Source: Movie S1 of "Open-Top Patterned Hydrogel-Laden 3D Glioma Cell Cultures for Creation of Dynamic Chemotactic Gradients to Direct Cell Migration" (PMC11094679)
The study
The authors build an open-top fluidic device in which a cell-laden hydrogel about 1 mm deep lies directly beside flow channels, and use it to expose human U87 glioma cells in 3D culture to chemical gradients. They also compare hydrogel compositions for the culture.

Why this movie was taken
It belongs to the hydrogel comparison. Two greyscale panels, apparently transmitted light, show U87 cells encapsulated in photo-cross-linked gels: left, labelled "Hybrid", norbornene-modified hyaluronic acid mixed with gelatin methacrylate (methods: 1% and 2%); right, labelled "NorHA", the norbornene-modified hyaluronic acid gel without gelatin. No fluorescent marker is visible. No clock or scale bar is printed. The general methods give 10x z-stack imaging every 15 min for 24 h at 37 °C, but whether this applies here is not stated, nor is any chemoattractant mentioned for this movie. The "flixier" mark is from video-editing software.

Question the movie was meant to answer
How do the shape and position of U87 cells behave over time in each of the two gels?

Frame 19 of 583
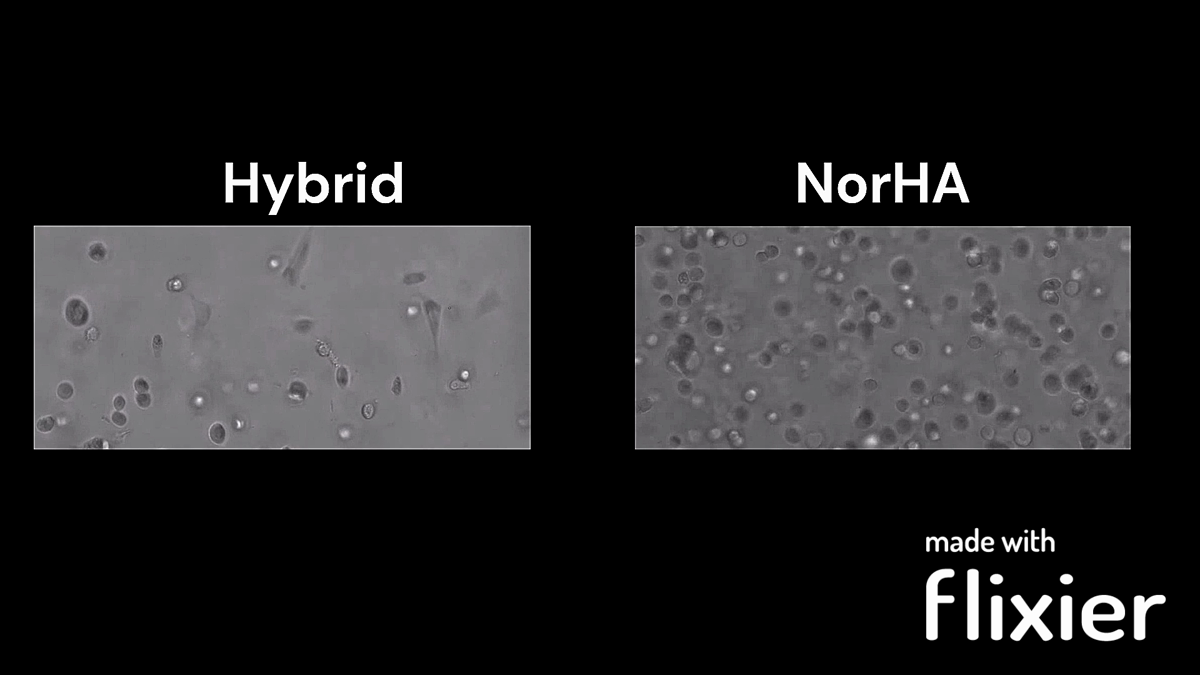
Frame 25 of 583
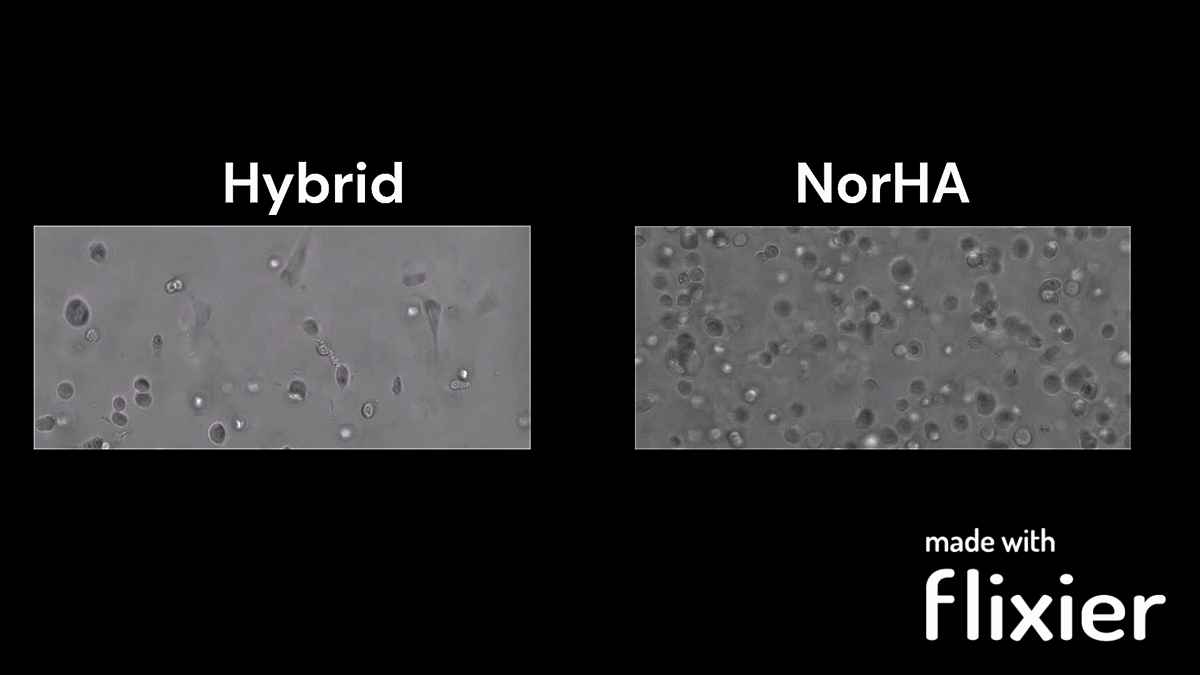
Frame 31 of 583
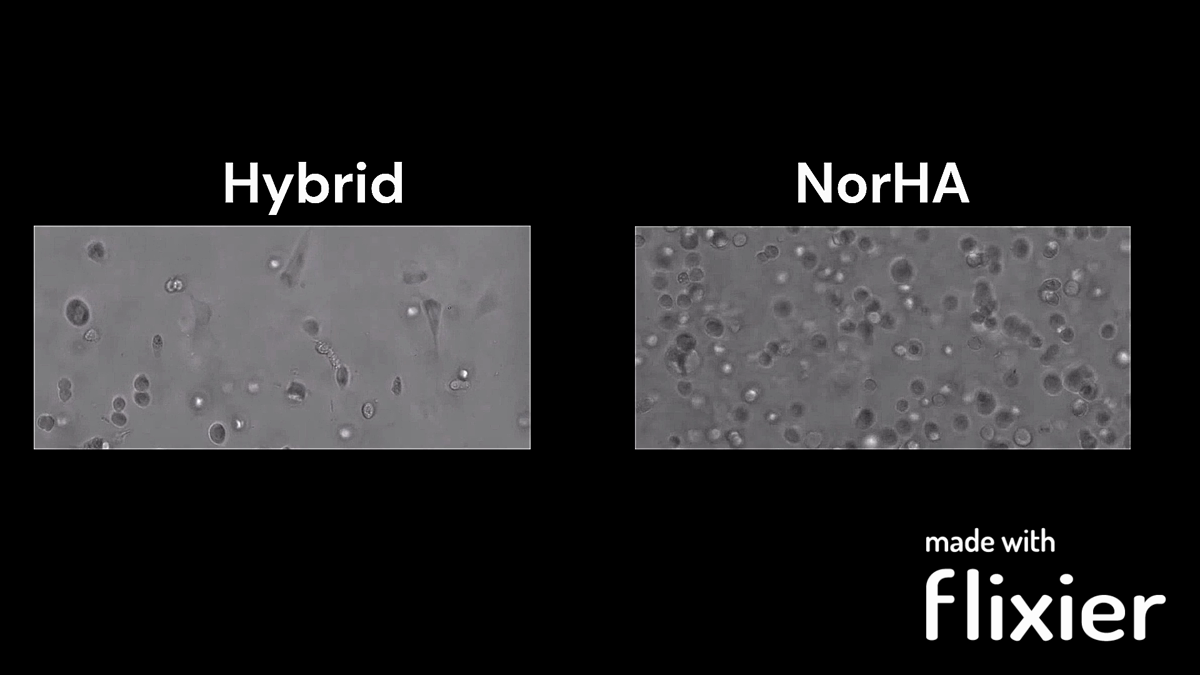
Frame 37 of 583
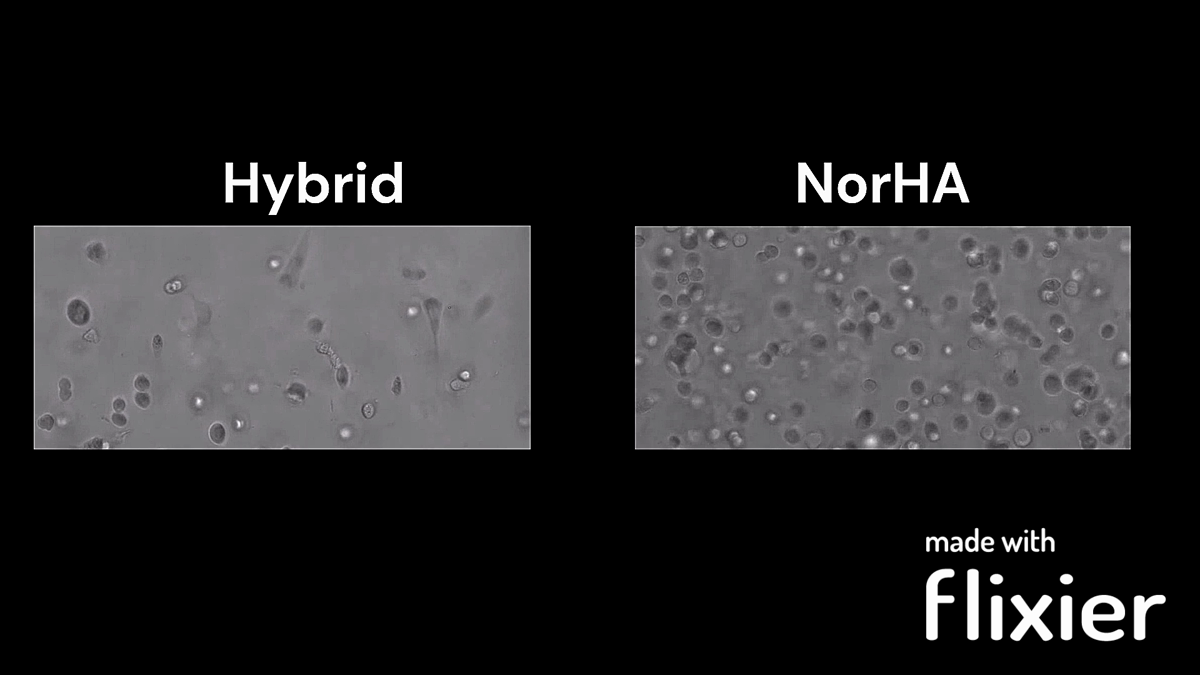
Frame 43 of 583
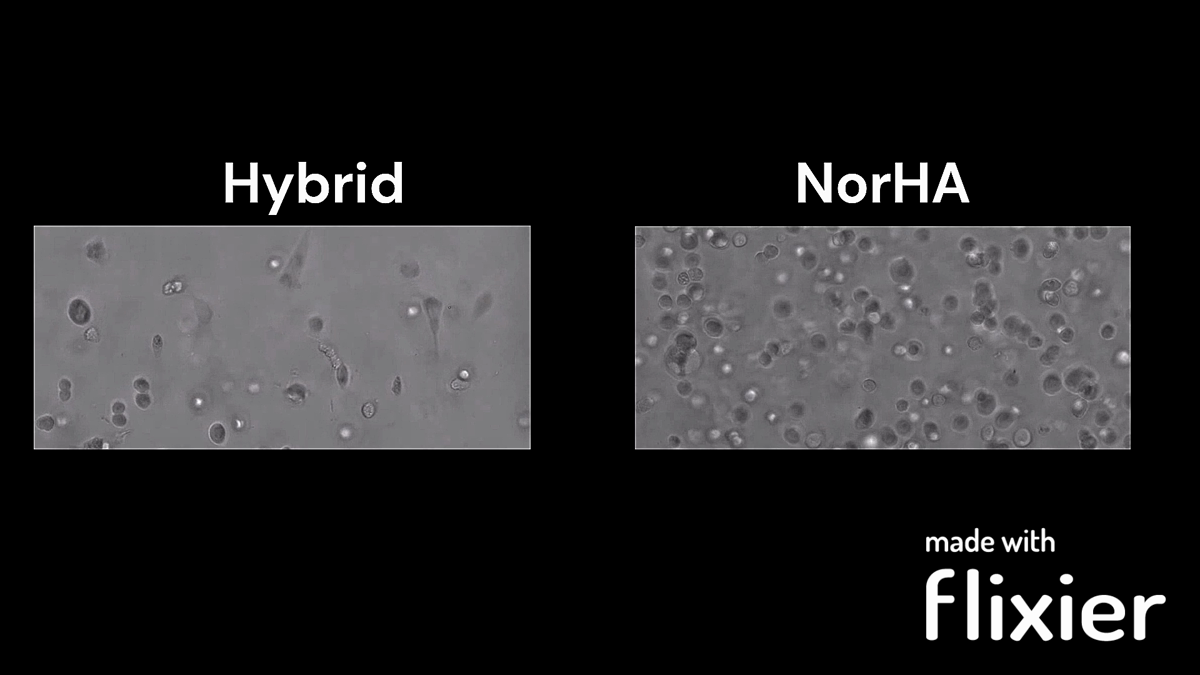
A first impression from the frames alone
Left NorHA clump repeatedly opens and refills a clear internal space. Seen: clear spaces open in the first frames, fill with granular material (about 85-250), then a larger clear space reopens (about 300 onward). It is widest near 481-517, with dark material pushed to one side, then partly refills (544) and clears again (577). The clump's outline changes much less than its interior. Inference: slow fluid pumping and release would explain this, either into a lumen between cells (inflation and leak, as in cysts) or into giant vacuoles. A lumen would mean trapped glioma cells can still pump ions and hold seals, so immobile would not mean inactive. Degeneration and refocusing remain possible.

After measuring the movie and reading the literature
Trapped glioma body loses and regains clear space
In one recording of tumour cells in a hyaluronic acid gel where they hardly migrate, a single large round body lost its clear internal space, later gained a larger one that moved around inside it, and partly lost that again; what fills and empties the space is not known.

The tests that would settle this finding cannot be run: the file has no membrane, fluid or viability dye and no z-stack. What follows concerns one body in one movie.

In the NorHA panel, where the authors report little or no migration, a large round body near the left edge is the largest connected area of change. Each image is held six frames, so there are 97 acquisitions, probably 24 h.

The reader's description holds in outline. The clear part of the interior covers about half of a fixed disc at first, about a tenth at acquisitions 28-40, 0.77 at 77-78, 0.35 at 92 and 0.49 at the end, at three thresholds. At whole-body size 1 of 14 bodies measured shows such a fall and regain. "Repeatedly" overstates it: one loss, one regain and one dip. The loss is the weaker half, since much of it falls while brightness and sharpness are still ramping; scored only afterwards, fall-and-regain is 0.12. The gain and partial loss that follow are not refocusing: drift is at most half a pixel and sharpness steps do not follow the clear area.

The reader missed that the clear space moves: right, top while tiny, right, top, right. The outline also seems to shrink and swell, from 15.9 to 17.9 px between the second and third phases, more than the 0.6 px a synthetic test allows as bias. But one of three size measures is not significant, the left side does not follow and the right side is smallest at the largest clearing. Some of the early size is focus, because control cells shrink then too. Volume change is therefore plausible, not shown.

I favour a fluid compartment in a large rounded cell, probably a vacuole, at about 40%. Close behind are a compartment merely rolling out of view, and fluid between cells or in a gel pocket. Degeneration is possible, since neighbours swell or turn granular. Pumping, seals and a polarised lumen are untested.

The paper does not describe this in the passages read, Figures 1-4 or the supplement, and Movie S2 has no cells to compare. Giant vacuoles are known in matrix-deprived epithelial cells after actin disruption and in drugged glioblastoma cells. What remains new is a single undrugged example in an adhesion-poor gel.

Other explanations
1. Reorientation of a compartment of near-constant size above or below the granular material: about 22% alone, and likely to contribute. For: the space moves; two sides of the outline do not follow. Against: interior is darker when it is lost (0.81 versus about 0.95 near maximum) and three of four size measures shrink.
2. Fluid outside cells: a gap between cells, or a cell crawling in a fluid-filled pocket of gel: about 22%. For: granular mass shifts inside a rounded wall; a small cell is attached; the paper says HA lacks adhesion motifs. Against: rim and outline alter together; no separate cell borders resolved. A sealed, polarised lumen is a small share of this.
3. Cell-in-cell: about 6%. For: known in detached cells. Against: no discrete inner cell.
4. Degeneration: about 9%. For: neighbours at (1080,408), (1107,435) and (795,437) abruptly swell or turn granular and one at (836,291) disperses into a pale disc; no viability dye in the movie. Against: gain, movement and partial loss continue to the end of the recording.
5. Focus or brightness artefact: about 1% for the whole; higher for the first loss, which overlaps the ramp.

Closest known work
Nearest opened: PMC11542918 (passages). Matrix-deprived mammary epithelial cells with actin disrupted form one giant vacuole by fusion of macropinosome-like vacuoles; it breaks up after re-adhesion. Same: cells without matrix adhesion, one space filling most of the cell, reversible. Differs: latrunculin needed, reported as restricted to certain secretory epithelia, suspension. That restriction counts against transferring it to U87.
PMC3118192 (passages): a drug fills U251 glioblastoma cells with clear vacuoles that fuse; at 1 uM most dissipate by 24 h. Same: glioblastoma, clear vacuoles, partly reversible. Differs: drug, 2D, other line, no regain.
PMC9944300 (passages): giant vacuoles of Schlemm's canal endothelium grow and collapse with pressure over minutes. Same: fluid space grows and collapses. Differs: pressure-driven, minutes rather than hours, other cell.
PMC7822940 (passages): time-lapse of entotic vacuoles; bears on the cell-in-cell rival.
Left as new: only that one undrugged body in an adhesion-poor gel shows loss, regain and movement of a clear space over a day.

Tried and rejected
Results against my reading:
- Size change. Versus clear fraction after a14: edge rho 0.81 (circular-shift 95th percentile 0.77), halo 0.80 (0.75), gradient radius 0.48, not significant (p 0.16). Step changes: 0.34, 0.47, 0.21. By sector: right 0.54, lower right 0.82, lower left 0.33, left -0.08; right-side radius lowest at the maximum clearing.
- Edge bias. On a synthetic disc of fixed size, changing the interior from dark to clear shifts the edge by 0.6 px or less (up, with a rim) and the halo by 0 to -0.6 px. The 2 px change is larger, so it is not wholly bias, but up to about a third of the edge change could be.
- Control cells: halo radius fell from a3-10 onward in three of four (e.g. 14.0 to 13.2 px, 11.2 to 10.1), so the early outline value of the target is inflated by the focus ramp; these controls do not re-expand by 2 px later, nearly flat after a28.
- Clear fraction varied in two of nine control cells (0-0.41, 0.29-0.52); those masks were scaled to each cell.
- After a14 the fall-and-regain score is only 0.12; 3 of 140 small discs elsewhere exceed 0.3.
- Clear fraction correlates with field sharpness (0.82), a shared slow rise; step changes 0.09.
Rejected: constant outline as stated; many cycles; refocusing after a13. First crop missed the body. Searches for rotating blebs and glioma lumens gave no closer match.

